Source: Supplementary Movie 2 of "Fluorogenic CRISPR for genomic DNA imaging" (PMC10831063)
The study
The authors build a CRISPR-based label for chosen DNA sites in living human cells. Catalytically dead Cas9 (dCas9) carries a guide RNA containing Pepper RNA hairpins. The reporter, tdTomato-tDeg (red), is designed to be degraded unless it binds Pepper. They call this fCRISPR and compare it with labels that use always-fluorescent proteins.

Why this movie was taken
It is the fCRISPR part of a three-movie comparison of chromosome motion; the other two movies use dCas9-GFP and MCP-GFP. The cells are living human cells, most likely U2OS (bone osteosarcoma; the line is not restated for this movie). The guide RNA targets Chromosome 3, and the red spots are labelled Chromosome 3 loci. Single panel, red channel only, spinning-disk confocal; no nuclear outline is drawn. 128 shots 117 ms apart, about 15 s in all; display rate 20 frames/s. The last frame is stamped 15 sec. The file opens with title text over the image, and some frames are repeats. The length of the white scale bar is not stated for this movie.

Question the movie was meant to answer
How do the labelled Chromosome 3 loci move, if at all, over about 15 s, and do individual loci behave alike or differently?

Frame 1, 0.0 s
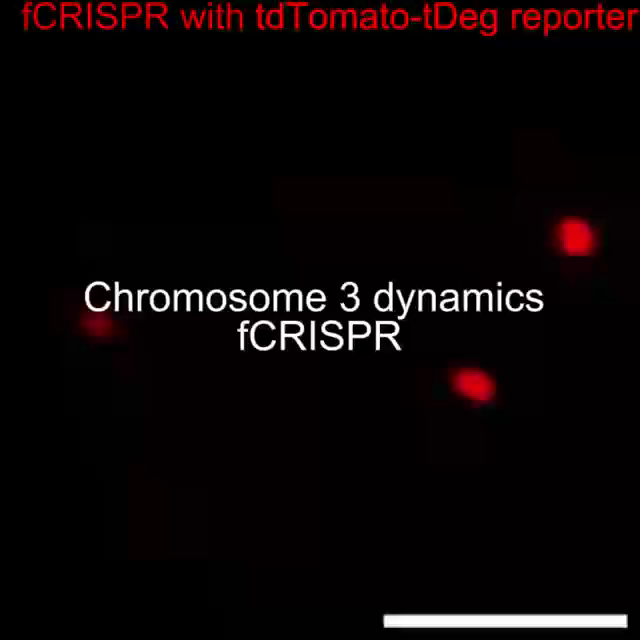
Chromosome 3 in a living human cell, most likely U2OS, is marked here at a chosen DNA site by dCas9, which binds without cutting. Its guide RNA carries Pepper hairpins that recruit tdTomato-tDeg. Free reporter exposes its degron and is sent to the proteasome, whereas Pepper binding shields the degron, so tdTomato should persist mainly where guide RNA holds it. Many complexes presumably gather on a repeated sequence to make one visible spot.

In interphase nuclei, such loci are known to jiggle within small territories, driven by thermal motion and ATP-dependent activity and restrained by the chromatin polymer and its attachments. The experiment asks how far each locus wanders in about 15 s, and whether the copies differ.

At the start, three loci are labelled: two strong and well separated, the third much fainter and partly under the title. The nearly dark surroundings fit efficient removal of unbound reporter, though display contrast could also hide a weak pool. The fainter locus may carry fewer complexes or lie out of focus. One strong locus is elongated, perhaps from extended chromatin or closely paired sister copies. Three loci would suit an aneuploid line, but with no nuclear outline, a shared nucleus is assumed. Motion cannot yet be judged.

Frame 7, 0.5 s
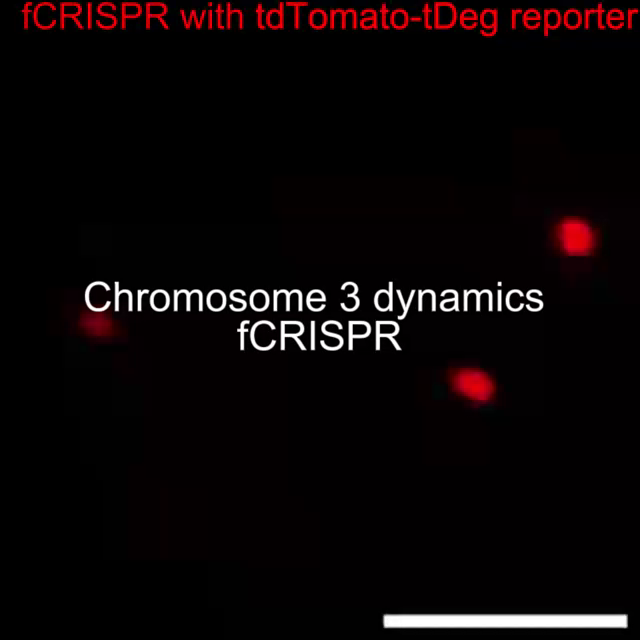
The three Chromosome 3 loci show no movement over this half second, but nothing here samples their motion: behind the title each locus keeps exactly its place, shape and relative brightness. Successive exposures of living chromatin should differ at least slightly from jostling and detector noise, so this is almost certainly one exposure held on screen, and no clock is running yet.

The stillness therefore says nothing about how tightly the chromatin polymer restrains these loci, nor about whether reporter stays bound to guide RNA or exchanges. In other live human cells, interphase loci on chromosome 19 move subdiffusively, so net displacement grows more slowly with time than in free diffusion (PMC10022681). Only changing exposures can show whether the Chromosome 3 copies do the same, or whether the three differ in mobility.

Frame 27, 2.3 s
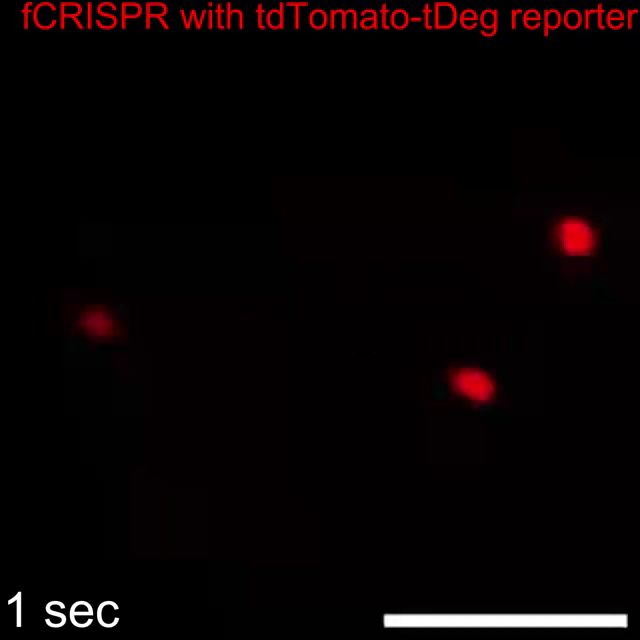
The three Chromosome 3 loci hold exactly the positions, shapes and relative brightness they had behind the title, so the same exposure is still on screen. The movie's own clock has only just appeared, at 1 s, which makes this the first usable time point in the nucleus. No interval has yet been sampled, and the stillness is evidence neither of confinement nor of equal mobility among the copies.

With the title gone, the weak locus is fully visible as a compact, slightly oblong spot. It is no broader than the strong ones, which leans toward fewer bound guide RNA–reporter complexes rather than strong defocus, although a dim blurred rim could be lost in the dark display. The elongated strong locus lies nearer the faint copy and the rounder one farther away. Its long shape could be an extended stretch of chromatin or a pair of sister copies, and only later exposures can test whether that shape lasts.

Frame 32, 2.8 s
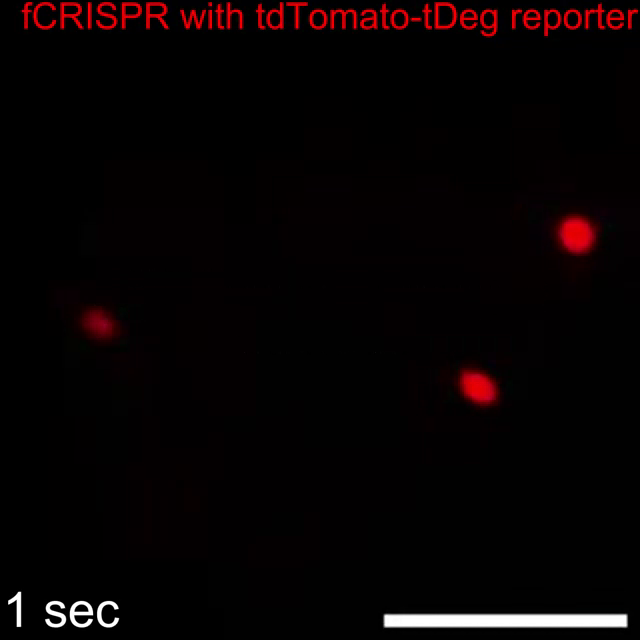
The elongated Chromosome 3 locus makes the first resolvable movement, a small step roughly along its own long axis, by a modest fraction of its length. The clock still reads 1 s, so this took less than about a second. The faint locus holds its place and the round strong one shifts only marginally, so stage drift or movement of the whole nucleus does not explain the step easily. A local nudge of the chromatin is more likely, probably from thermal jostling with some ATP-dependent contribution. One step cannot separate these, nor show that this copy is more mobile.

The locus also looks slightly shorter and its axis a little steeper, as its trailing end draws in. The labelled chromatin may be turning or compacting, or a sister copy may be tilting out of focus, but video compression distorts the spot edges enough to leave this uncertain. All three copies stay bright relative to the dark surroundings, with no sign of label loss.

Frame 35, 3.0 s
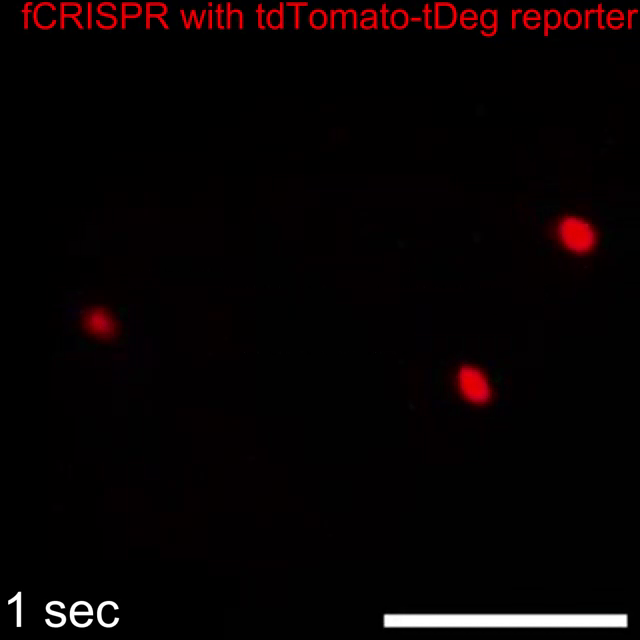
The elongated Chromosome 3 locus moves again and also turns: over a few tenths of a second its centre shifts by roughly an eighth of its length and its long axis steepens by about 20 degrees. The end farther from the faint locus swings inward while the other end swings up by a comparable distance, so the labelled segment pivots about its middle as well as being carried along. This strengthens the earlier hint of turning. Chromatin forces probably act unevenly along an extended segment, or one of two paired sister copies moves relative to the other; the blurred spot cannot separate these.

The other two copies keep their positions to within small flicker, which argues against whole-nucleus rotation or drift and suggests local motion. The rounder strong locus becomes slightly oblong without a clear shift. All three spots now stretch along a similar diagonal, so optics may contribute to that shape, though not readily to one copy turning alone. A lasting mobility difference between copies is still unproven.

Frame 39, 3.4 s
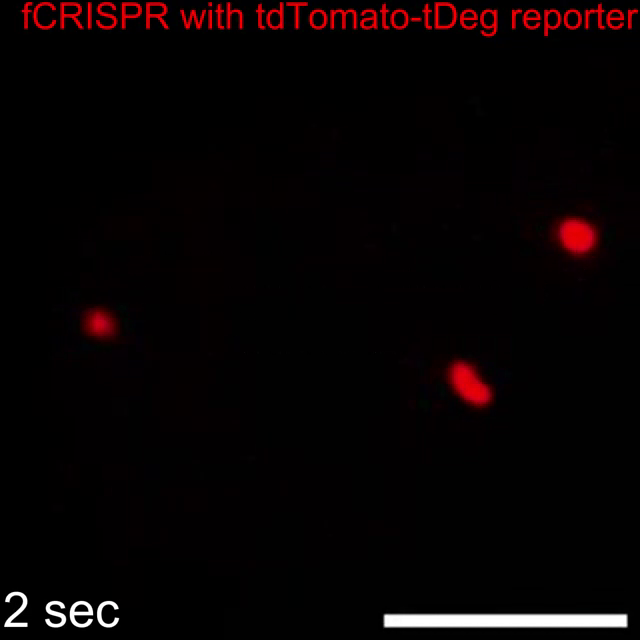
The elongated Chromosome 3 locus first draws in slightly, then stretches abruptly. Most of the lengthening comes within about one exposure, roughly a tenth of a second. The end nearer the faint locus reaches outward while the opposite end nearly holds its place, leaving a longer, narrower, slightly bent label with a hint of a waist. The shortening and steepening noted earlier were therefore reversible, not lasting compaction.

A bent, waisted outline suggests two linked parts moving partly independently: either paired sister copies easing apart, or one flexible chromatin segment whose ends are jostled unequally. Tilting of such a pair back into the focal plane could also lengthen it, and the saturated spots cannot separate these.

The other two copies keep their positions and become slightly rounder, so shared optical blur or nuclear drift explains this stretch poorly. So far this copy differs mainly in changing its shape, with little net travel.

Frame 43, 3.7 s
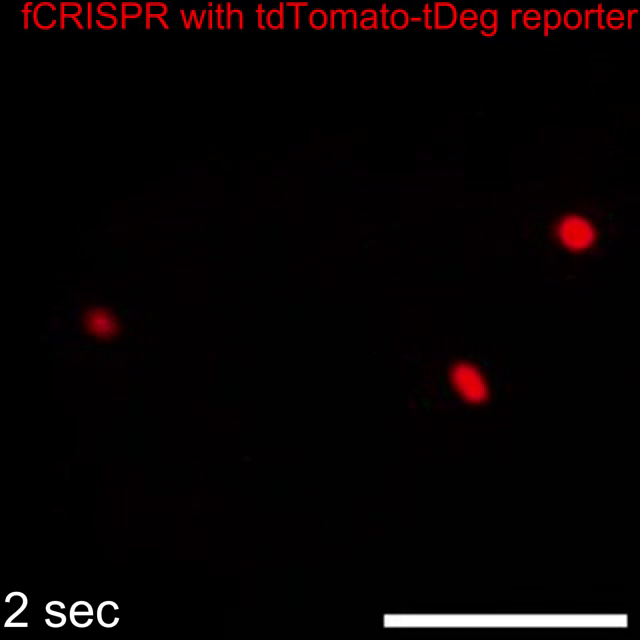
The elongated Chromosome 3 locus recoils from its stretched state. Within about one exposure it loses its bend and waist and becomes a shorter, smoother oval, then only fluctuates slightly. The end farther from the faint locus draws in most while the nearer end almost holds, so the centre barely travels. A short-lived extension that relaxes this quickly suits a flexible, tethered chromatin segment, or sister copies still held together. It weakens my earlier suggestion that sisters were easing apart, at least as a lasting separation. A brief tilt, or noise at the edge of a saturated spot, could still mimic the recoil.

The round copy edges slightly away from the elongated one late in the interval, a shift too close to flicker to count as travel. The faint copy stays in place but looks dimmer and more diffuse, probably from slight movement out of focus or noise. Such a brief change does not show reporter loss.

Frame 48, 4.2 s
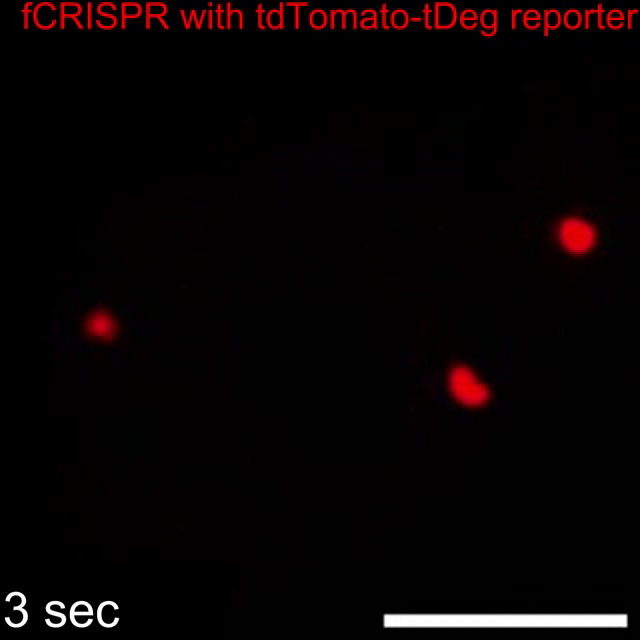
The elongated Chromosome 3 locus folds into a bent, two-lobed shape. It stays a smooth oval at first, becomes shorter and broader, then develops a notch on the side facing the round copy within about one exposure. The notch deepens in the next exposure as the lobe farther from the faint locus swings outward. A bend that returns and grows over successive exposures is harder to dismiss as edge noise, so the earlier smooth oval was probably a passing state rather than a settled shape. Two linked parts changing their angle would explain this, either paired sister copies or one flexible chromatin segment; the joined lobes show no separation.

The round and faint copies keep compact outlines. All three loci shift very slightly in the same direction, so some of this small travel may be nuclear or stage drift, which cannot produce the bend. The faint copy regains brightness, favouring focus or noise over reporter loss in its earlier dimming.

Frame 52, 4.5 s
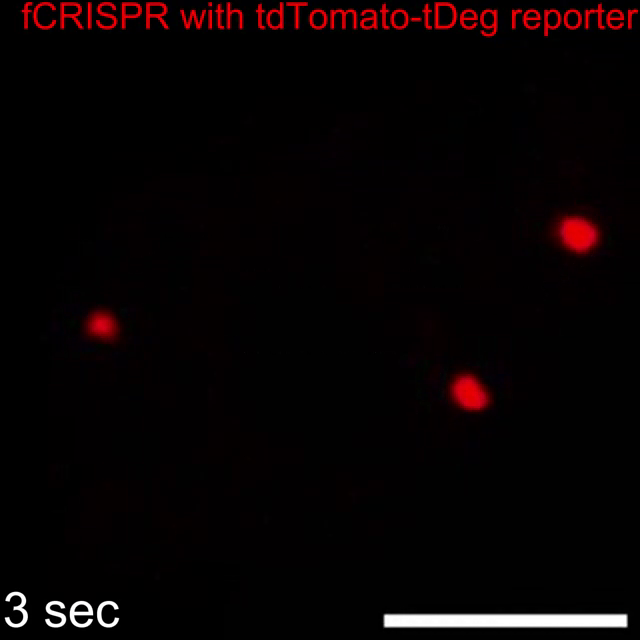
The elongated Chromosome 3 locus unfolds and compacts again. Its bend persists and sharpens slightly for one more exposure as the lobe nearer the faint locus narrows. The notch then mostly fills within the next exposure, leaving a short, smooth oval. This second relaxation suggests a flexible connection whose two parts repeatedly change angle without coming apart, whether they are paired sister copies or one chromatin segment. Nothing here shows a motor pulling the parts back; thermal jostling with elastic recoil of the chromatin could suffice, and tilting of one lobe behind the other could look the same.

In the last exposure the compacted oval also moves as a whole, by roughly a seventh of its length, away from the round copy. The round copy moves slightly the opposite way and the faint copy barely moves, so shared drift does not explain this step, although rotation or deformation of the nucleus could contribute. All three copies keep their label.

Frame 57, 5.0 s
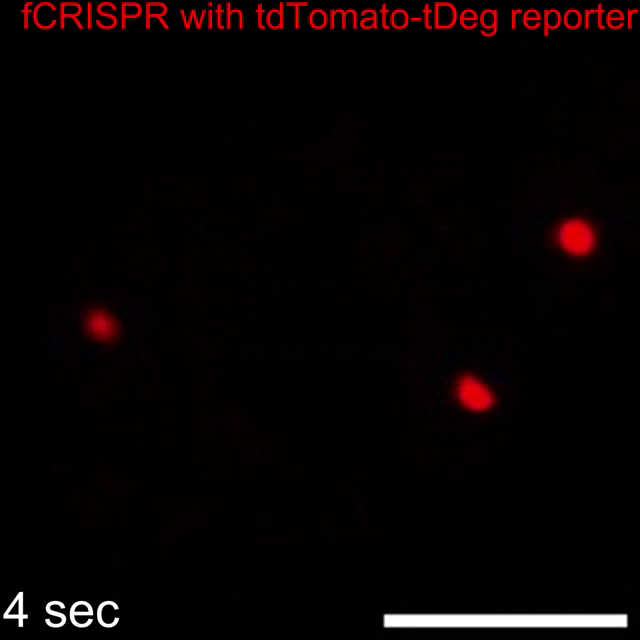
The elongated Chromosome 3 locus keeps changing shape and then takes another step. The end farther from the faint locus first narrows to a tip as the long axis flattens, and the label then lengthens into an oval. In the last exposure the pattern reverses: the near end becomes the narrow one, the bulk lies at the far end, and the axis steepens again. Two linked parts changing their angle or depth could produce this exchange, and the label itself need not redistribute.

As it reshapes, the locus steps away from the faint copy by roughly a seventh of its length. This is a new direction, nearly across its previous step, so it does not undo that step; such independent small steps suit random jostling, and no pull back toward a tether point is visible here. Part of the apparent step may come from the label's bulk moving to the far end. The round copy barely shifts and becomes rounder, while the faint one stays put and dims slightly, within its earlier flicker. Shared drift therefore fits poorly.

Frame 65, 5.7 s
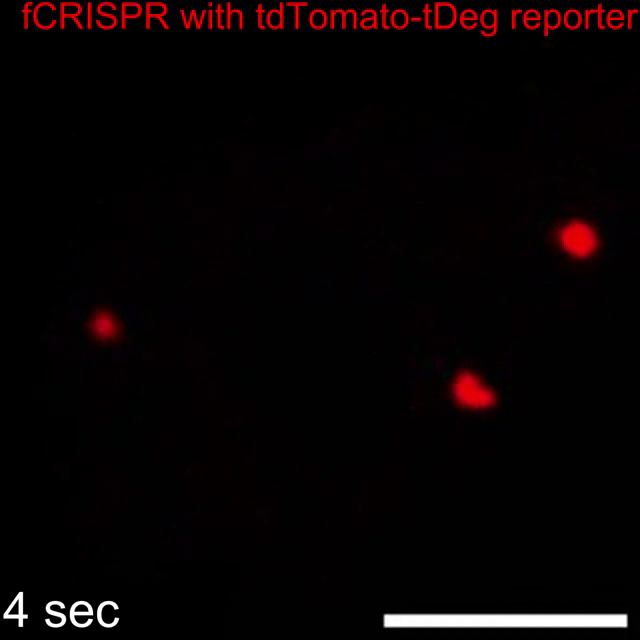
The elongated Chromosome 3 locus holds together as a single oval for most of this interval, then folds abruptly. Its axis first steepens, its outline smooths and it briefly narrows. Within about the last exposure, a notch opens on the side facing the round copy, while the far lobe swings outward and the bulk of the label returns to the end nearer the faint copy. The earlier fold had its notch on this same side, so the two parts probably return to a similar arrangement, as expected if local attachments limit how the segment can turn. Two similar folds are few, however, and one lobe changing depth could contribute.

The locus's centre travels little despite this reshaping. The round and faint copies stay compact and both shift slightly in the same direction, which could be small drift but cannot create a notch in one copy. The copies continue to differ more in internal flexing than in net travel, although a compact label could hide similar flexing below the resolution limit.

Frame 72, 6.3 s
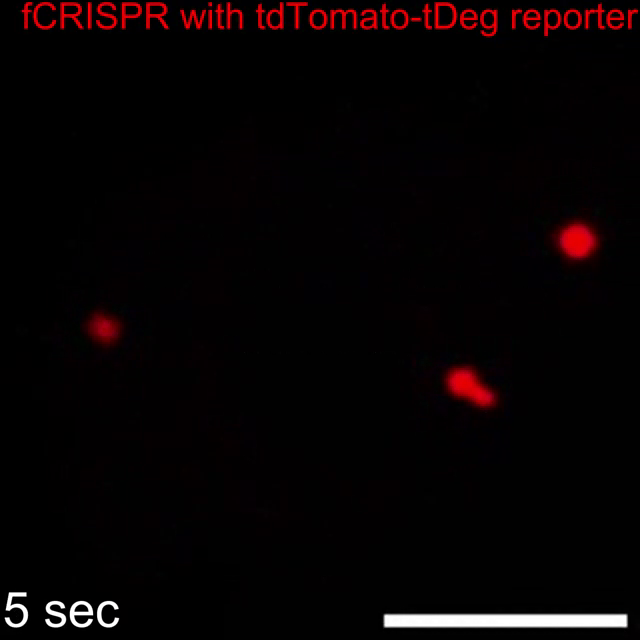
The elongated Chromosome 3 locus now resolves into two unequal lobes, the clearest sign yet that it contains two partly independent parts. Its fold first closes into an oval within about one exposure. The far end then tapers and a waist deepens progressively over the last three or so exposures. The larger lobe moves toward the faint copy while the smaller one nearly holds its place, so the parts spread by unequal movement, not by sliding together.

The gradual growth fits loosely linked sister copies drifting apart, or one chromatin segment extending. Sisters should offer similar numbers of guide RNA target sites, so the unequal lobes suggest uneven labelling, a difference in depth, or a single unevenly packed segment. The bridge could be labelled chromatin or merely overlapping blur, and earlier stretches recoiled, so lasting separation is unproven.

The round and faint copies shift slightly in a different direction from the larger lobe, so shared drift cannot explain its movement. The faint copy dims and blurs again, within its earlier fluctuations.

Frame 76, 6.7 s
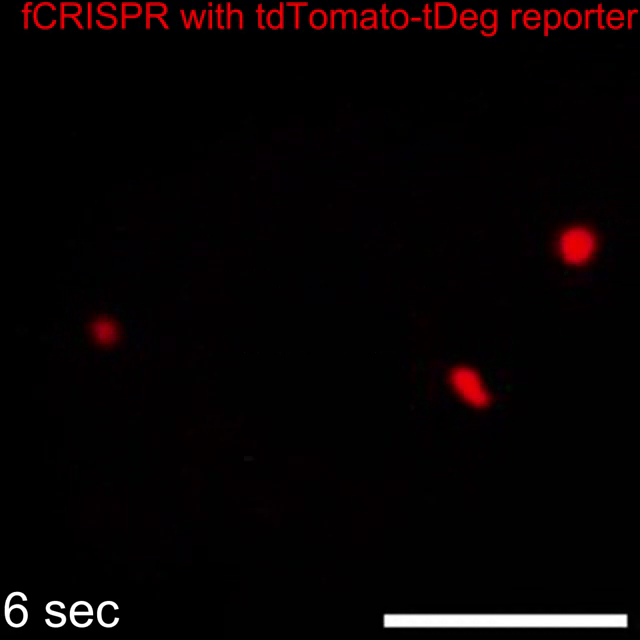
The elongated Chromosome 3 locus recoils from its two-lobed state, so that separation was transient and its two parts remain linked. Within about one exposure the waist largely fills and the label shortens. Over the next exposures it becomes a smoother, tapered oval, with only a slight indentation left by the end. Both ends draw inward and the axis steepens, while the centre hardly travels. The previous separation built over several exposures but closed in about one, which could reflect elastic pull from the connecting chromatin or cohesion between sister copies. One lobe moving behind the other could look the same, and the thinner far end still leaves unequal labelling or depth possible.

The round copy makes a small step toward the elongated one during the first exposure, then holds. The faint copy makes a comparable but later shift in nearly the same direction, staying compact and dim. Their different timing fits simple shared drift poorly, though both shifts are close to flicker.

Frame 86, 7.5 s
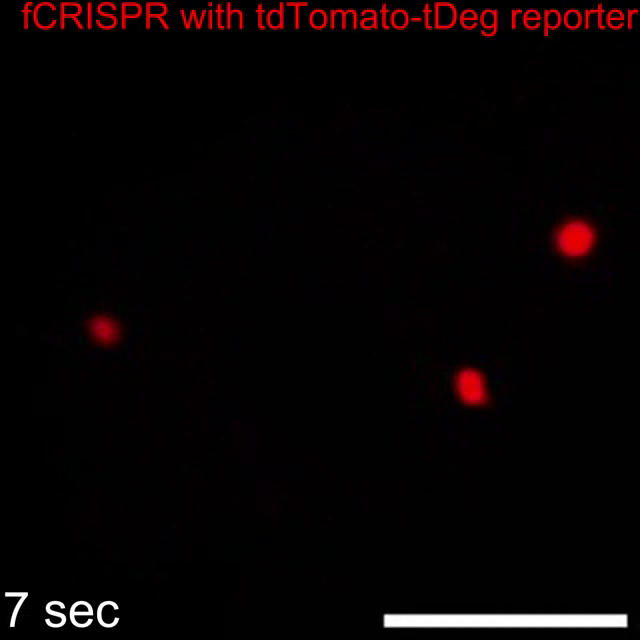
The elongated Chromosome 3 locus goes through another cycle of bending, stretching and recoil. Over about two exposures its far end swings outward and a notch reopens on the side facing the round copy, the third fold there, which strengthens the idea of a preferred arrangement. The far lobe then extends into a narrow tip before the label thickens into a tapered oval that lasts several exposures. Over the last two exposures it shortens by nearly a fifth and its axis turns much steeper, leaving a compact body with at most a trace of the tip. Both ends draw in, the near end somewhat more, so linked parts probably folded together or one tilted behind the other. A single short state is not evidence of lasting compaction.

The round copy now moves more clearly, away from the elongated one by about a sixth of its width, in small steps near the start and at the end. This reverses its previous step, as a tethered locus might. The faint copy barely moves, so simple drift does not explain it, and compact loci evidently travel too.

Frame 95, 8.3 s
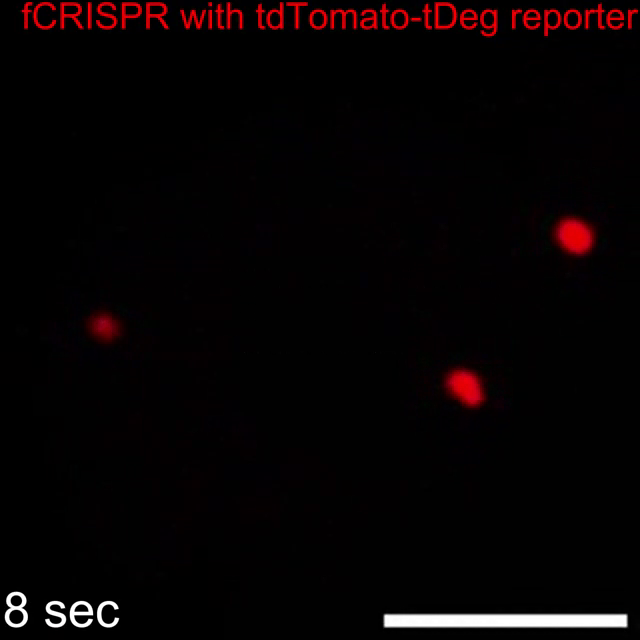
The elongated Chromosome 3 locus leaves its compact state within about one exposure, so that shortening was also transient. Its label first flattens into a diagonal oval, then extends over several exposures into a longer shape with a broad end nearer the faint copy and a narrow far end. The broad end keeps to the same side, suggesting that the two parts retain a lasting difference in labelling, packing or depth rather than exchanging places freely. The axis then steepens briefly. In the last exposure it swings back, and the locus shortens, broadens and steps toward the faint copy by roughly a seventh of its length.

The round and faint copies make small net shifts in another direction, but at different moments: the faint copy moves midway through the interval and the round one only in the last exposure. Shared nuclear or stage drift therefore explains even these poorly. The round copy turns oblong along a similar diagonal in that last exposure, so blur or focus may contribute to both final shapes. Local chromatin jostling, held in check by linkage, remains the simplest explanation for the repeated stretching and turning.

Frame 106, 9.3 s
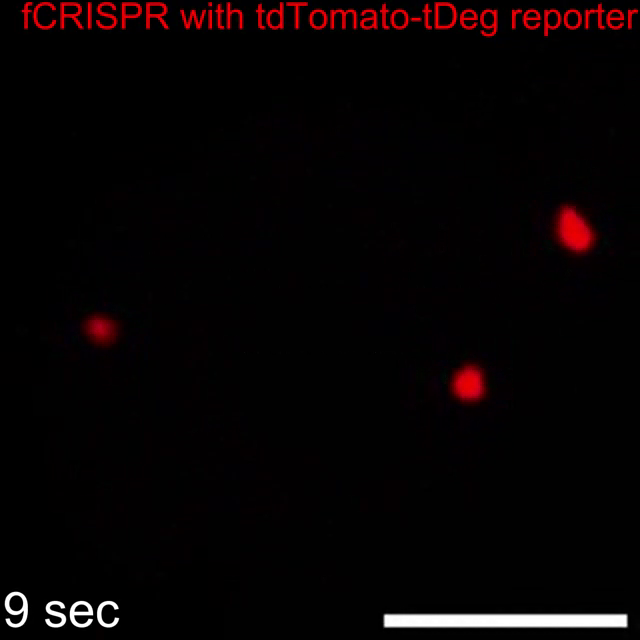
The round Chromosome 3 locus now shows the flexing that had seemed peculiar to the elongated one, so the copies differ less in kind than I suggested. The round copy first becomes a modest oval. Within about the last exposure, roughly a tenth of a second, it stretches and steepens, sending a narrow tip away from the elongated copy while its other end nearly holds. The elongated copy is nearly round at that moment, so shared blur or drift cannot explain both shapes. Flexible chromatin or linked sister copies could be present at both loci, the round copy's parts perhaps having overlapped or been stacked in depth until now. A single stretch cannot distinguish these.

The elongated copy, meanwhile, passes from a tapered shape to an oval, shows a mild notch on the usual side, steps away from the faint copy by roughly a seventh of its length, then draws in until almost round. The faint copy shifts slightly away from the others and stays there. All three remain labelled.

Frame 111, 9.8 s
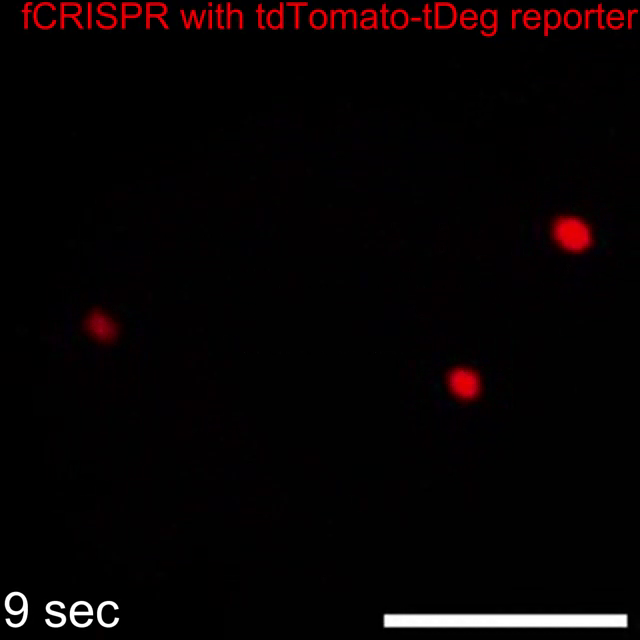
The round Chromosome 3 locus recoils from its stretch, so it shows the same reversible flexing as the elongated copy. Its narrow tip draws back over successive exposures while the opposite end nearly holds, leaving a smooth oval. That suits a tethered, flexible chromatin segment, or still-linked sister copies, relaxing elastically; tilting in depth remains possible.

The elongated copy first steps toward the faint one by about a sixth of its width, while putting out a small, dim bud on the side facing the round copy. The bud is gone by the next exposure, and the locus then settles into a compact oval near its new position. A dim bud fits unequal labelling or depth of its two parts. Because it lies where the notch usually opened, it weakens my idea of one preferred fold.

The faint copy barely moves. All three finish oblong along a similar diagonal, so optics may shape these final outlines, but cannot explain the separate retraction and budding.

